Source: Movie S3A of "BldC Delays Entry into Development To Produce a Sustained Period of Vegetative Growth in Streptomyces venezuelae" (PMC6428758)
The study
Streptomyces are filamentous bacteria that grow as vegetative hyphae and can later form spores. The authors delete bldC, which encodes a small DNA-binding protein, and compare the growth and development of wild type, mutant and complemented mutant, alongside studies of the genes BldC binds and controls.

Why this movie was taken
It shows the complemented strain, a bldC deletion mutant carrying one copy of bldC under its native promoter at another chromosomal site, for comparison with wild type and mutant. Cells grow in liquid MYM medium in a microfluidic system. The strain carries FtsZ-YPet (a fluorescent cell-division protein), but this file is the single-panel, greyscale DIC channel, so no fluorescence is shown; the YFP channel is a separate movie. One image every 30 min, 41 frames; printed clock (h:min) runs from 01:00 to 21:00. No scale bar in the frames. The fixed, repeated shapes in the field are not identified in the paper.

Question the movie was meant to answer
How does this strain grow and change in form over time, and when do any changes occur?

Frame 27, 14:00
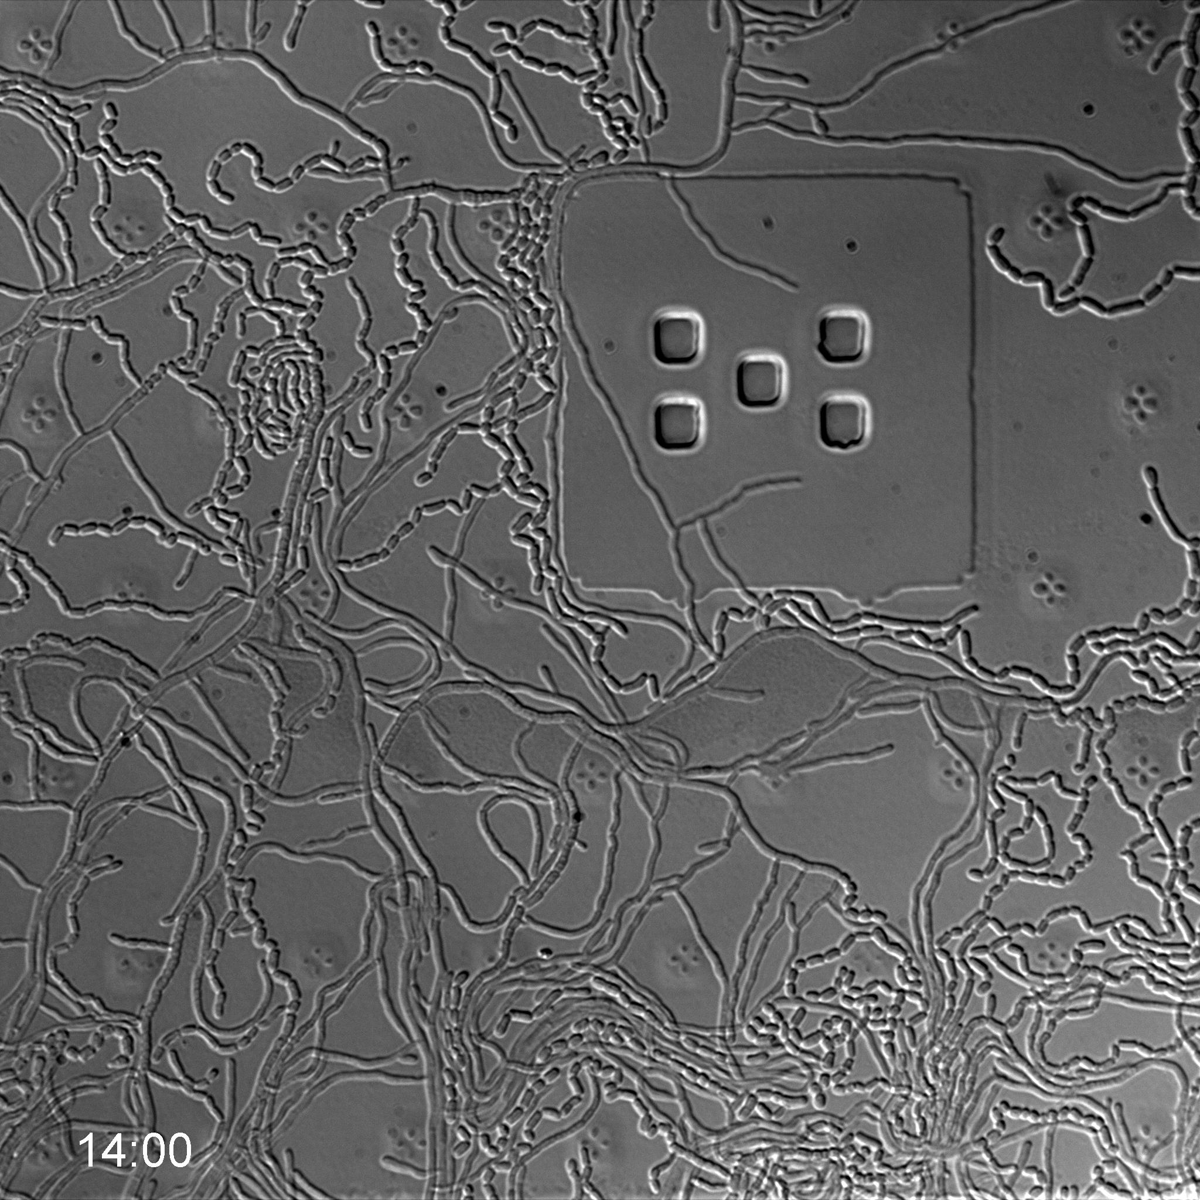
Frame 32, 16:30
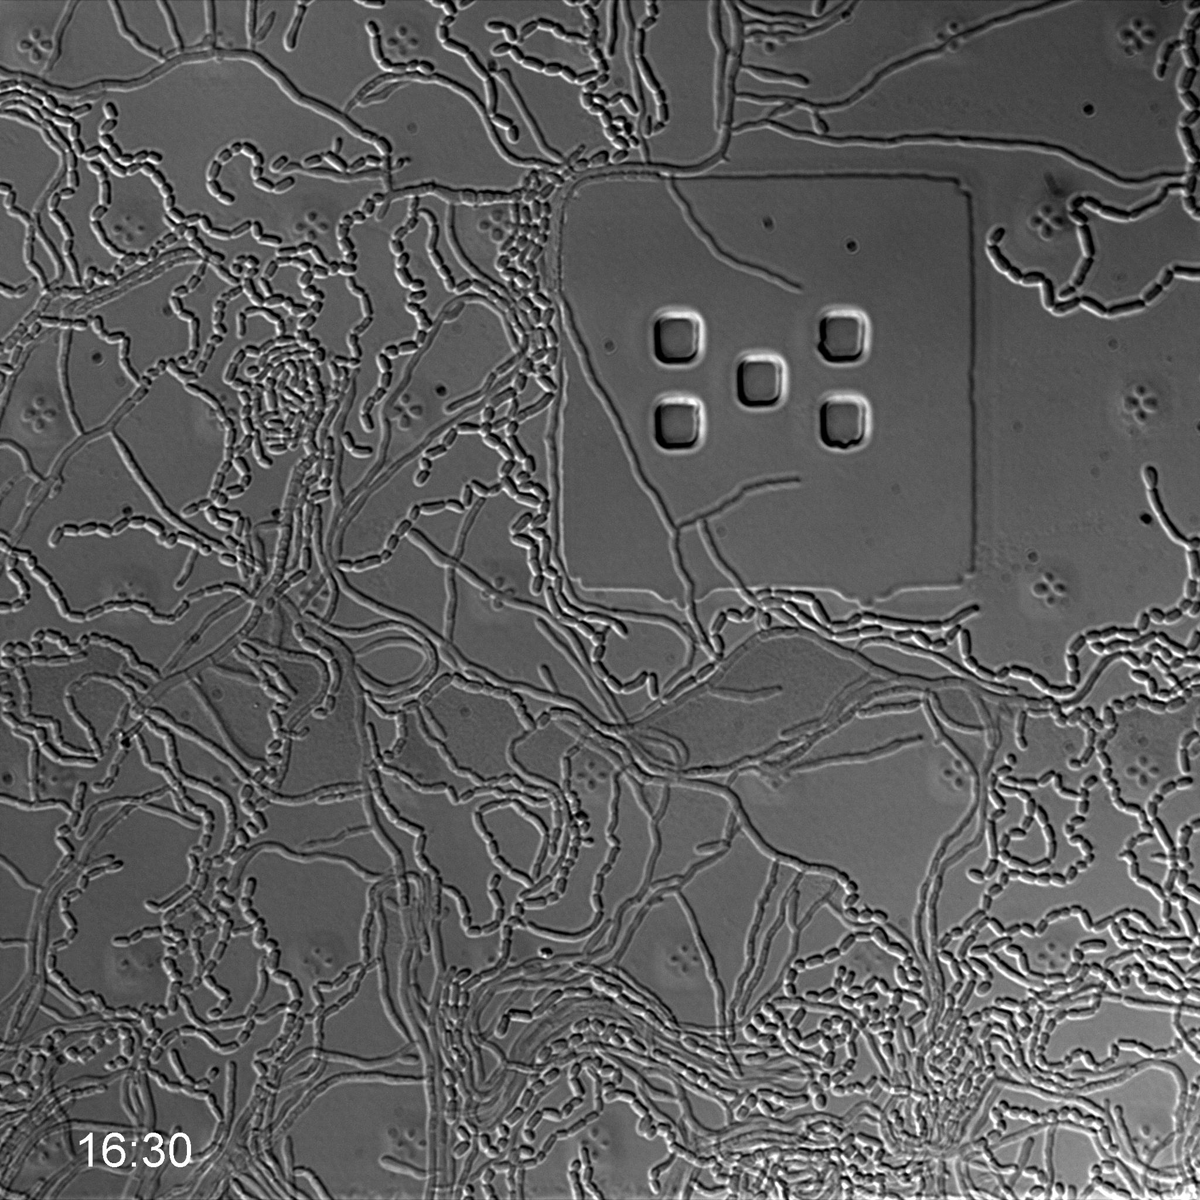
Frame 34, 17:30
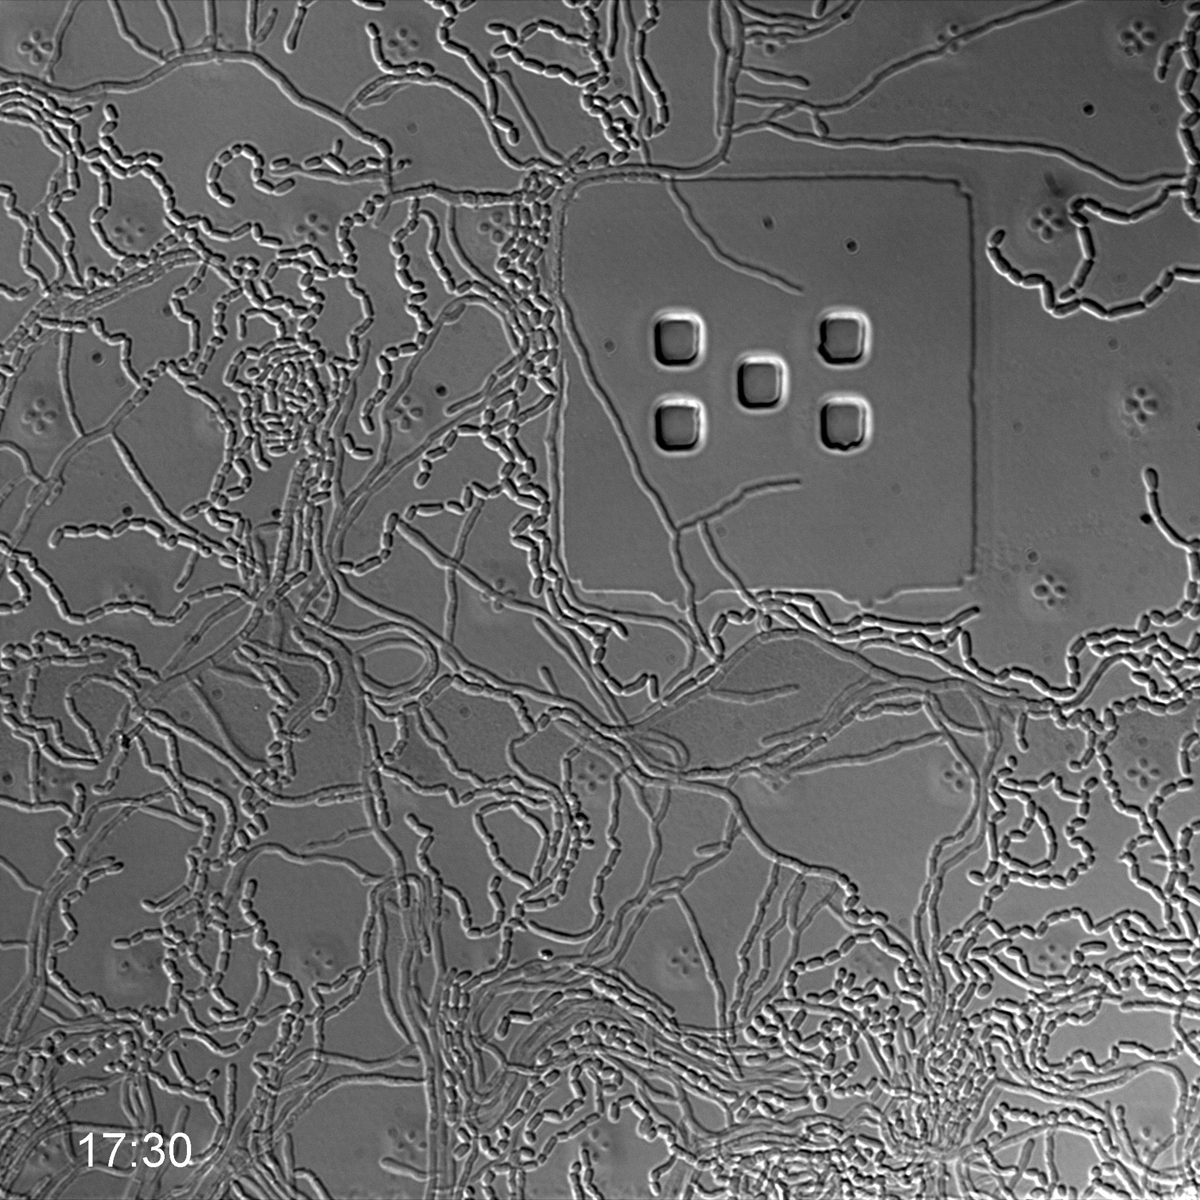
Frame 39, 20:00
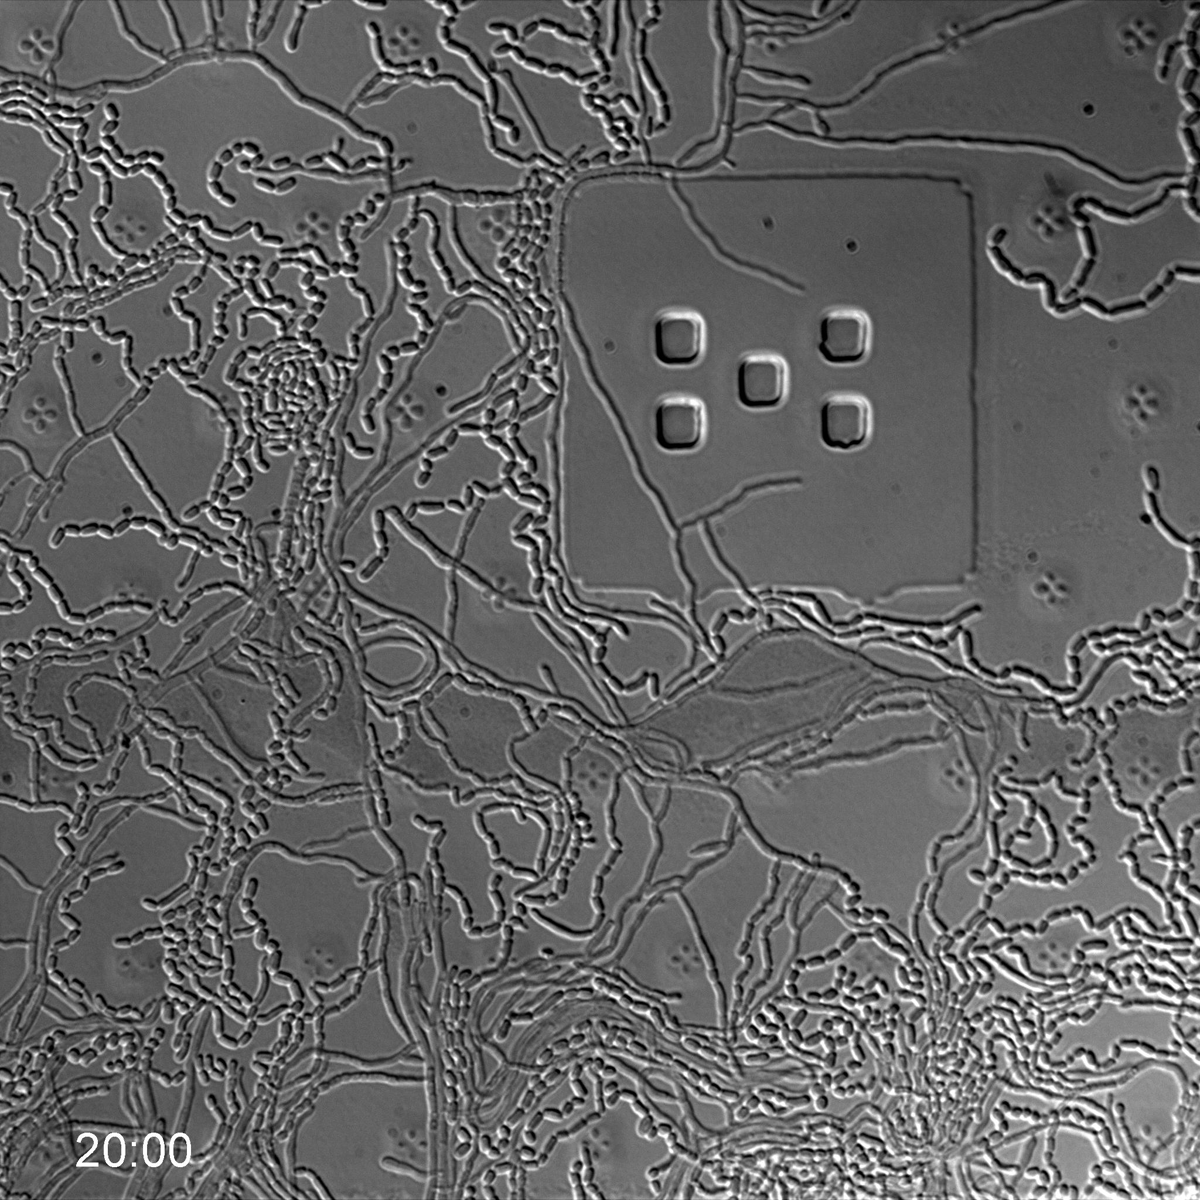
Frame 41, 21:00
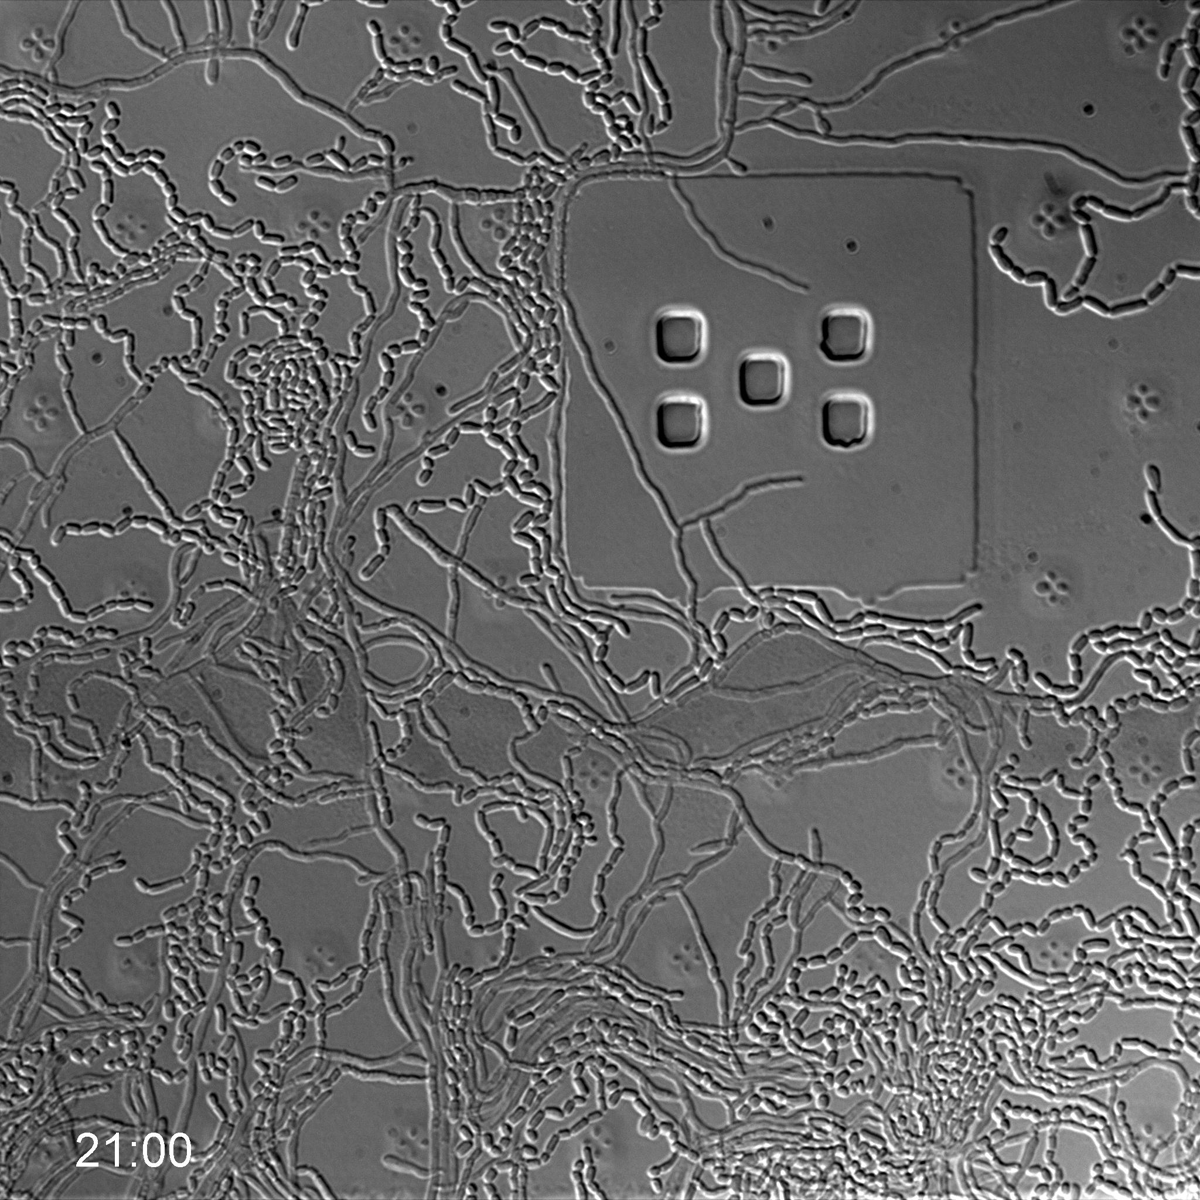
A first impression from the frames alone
Smooth hyphae start or restart growth after most of the mycelium has segmented. Seen: from about 15:00-16:30, after most neighbours have become chains, several narrow smooth hyphae lengthen frame by frame and are still growing at 21:00. Known: sporulation is normally described as the end of hyphal growth. Inference: some compartments escape commitment, or new spores germinate early, perhaps on nutrients released by neighbours. That is a mixed strategy rather than a uniform end state. The parent compartments cannot be identified here.

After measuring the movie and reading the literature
Unsporulated hyphae keep growing beside spore chains
While most of this bacterial mycelium turns into spore chains, at least five smooth hyphae in one field keep growing at their tips, and two in the wild-type field do so too, in a chamber continuously fed with used medium.

What could not be tested comes first: parents could be traced for only 2 of 5 tips, nutrients were not varied, and no stage marker other than FtsZ is available. The cause of the growth is therefore inferred.

The observation is real. Five of five smooth tips followed at the named places lengthen after most hyphae have become chains. The pocket tip moves 77 px along a fixed path between frames 29 and 39 over near-empty background, with its base unmoved. The tips beside the coil, in the lower left, in the pocket bundle and at the foot of the square also advance. Not all smooth tips do: two others hardly move, and one apparent new branch was an older tip crossing a trunk.

The interpretation is weaker. The coil and pocket tips are branches already present at 11:00 (frame 21), so they do not start at 15:00-16:30, and these two can be traced. In the YFP channel, three of three outgrowths viewed have diffuse signal and at most isolated rings, unlike the ladders of their neighbours. That favours hyphae that had not committed. Against a simple reading, the trunk beside the pocket branch does carry regularly spaced rings, so escape from a dividing hypha is not excluded there. I saw no germ tube from a chain, but the lower-left base is hidden.

"Restart" is supported only as slowing and recovery, in two of five tips: the pocket tip falls to about 2 px per half hour and later reaches up to 14, and the foot tip accelerates after frame 37. No full stop was shown, and contact is as good an explanation as nutrients.

In the wild-type crop two of four free tips keep growing through 22:30, with isolated rings. About three free tips in mutant crops stay still, in line with the paper's statement that the mutant's entire biomass differentiates. This is by eye, one field per strain, and a whole-field measure did not give a usable strain comparison.

Spent medium flows to the end of the experiment. The passages read do not report late tip growth, though Fig. 3 shows smooth hyphae beside chains at 21 h. Continued vegetative growth after development begins is already reported for S. coelicolor in a fed chip, and exploring with sporulating growth in S. venezuelae colonies.

Verdict: a real observation, most likely unsynchronised commitment with continued vegetative growth; a new example of a known kind, low interest.

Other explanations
1. True late resumption (neighbour nutrients or relief of inhibition), about 15%. For: 2 of 5 tips (C1, E) accelerate about 5-fold. Against: 0 of 5 shown fully stopped; accelerations differ in time (C1 about f33-34 and f38, E about f37-38); release from contact could give the same curve; untested.

2. Escape of a branch from a hypha whose trunk has already laid rings, about 7%. For: rings beside the C1 base. Against: A leaves a smooth, dim hypha; two parallel hyphae near C1 prevent assignment.

3. Early germination of new spores, about 2%. For: B has no visible base. Against: no germ tube seen in the chain-rich crops inspected; 30 min sampling and overlap limit this.

4. Sliding or drift, about 1%. Against: fixed bases and monotonic gain in length for A and C1. Chains do shift, and F was a crossing tip.

Incomplete complementation as sole cause is unlikely because wild type shows the same.

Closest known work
Nearest, opened (passages): PMC10989842. In a continuously fed chip, S. coelicolor vegetative hyphae "did not lyse; instead, they continually grew even after the emergence of aerial hyphae". Same: vegetative growth continues after reproductive development begins, under feeding. What is left as new: S. venezuelae submerged, single tips followed beside spore chains, with FtsZ state, and slow-then-fast speed in 2 of 5.

Opened (passages): PMC11005364. S. venezuelae exploration can proceed in tandem with sporulation; colony scale, on agar, nutrient-specific.

Not opened, abstract openings only: PMC10117723 (regrowth of phage-resistant mycelium into lysis zones); PMC8788739 (liquid sporulation "near-synchronised"); PMC5429633 (stochastic germination).

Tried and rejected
Whole-field newly covered area: discarded because moving chains, focus and illumination dominate it. As it came out it did not support a strain difference of the expected kind (new skeleton pixels f38-41: main 604, wild type 5400, mutant 1399; f35-38: 406, 753, 946), so the mutant contrast rests only on eye-followed tips. A late new branch (F) was rejected on zooming. Automatic tracking was rejected for A, E and for B after f34. Germination was looked for in chain-rich crops and not seen.

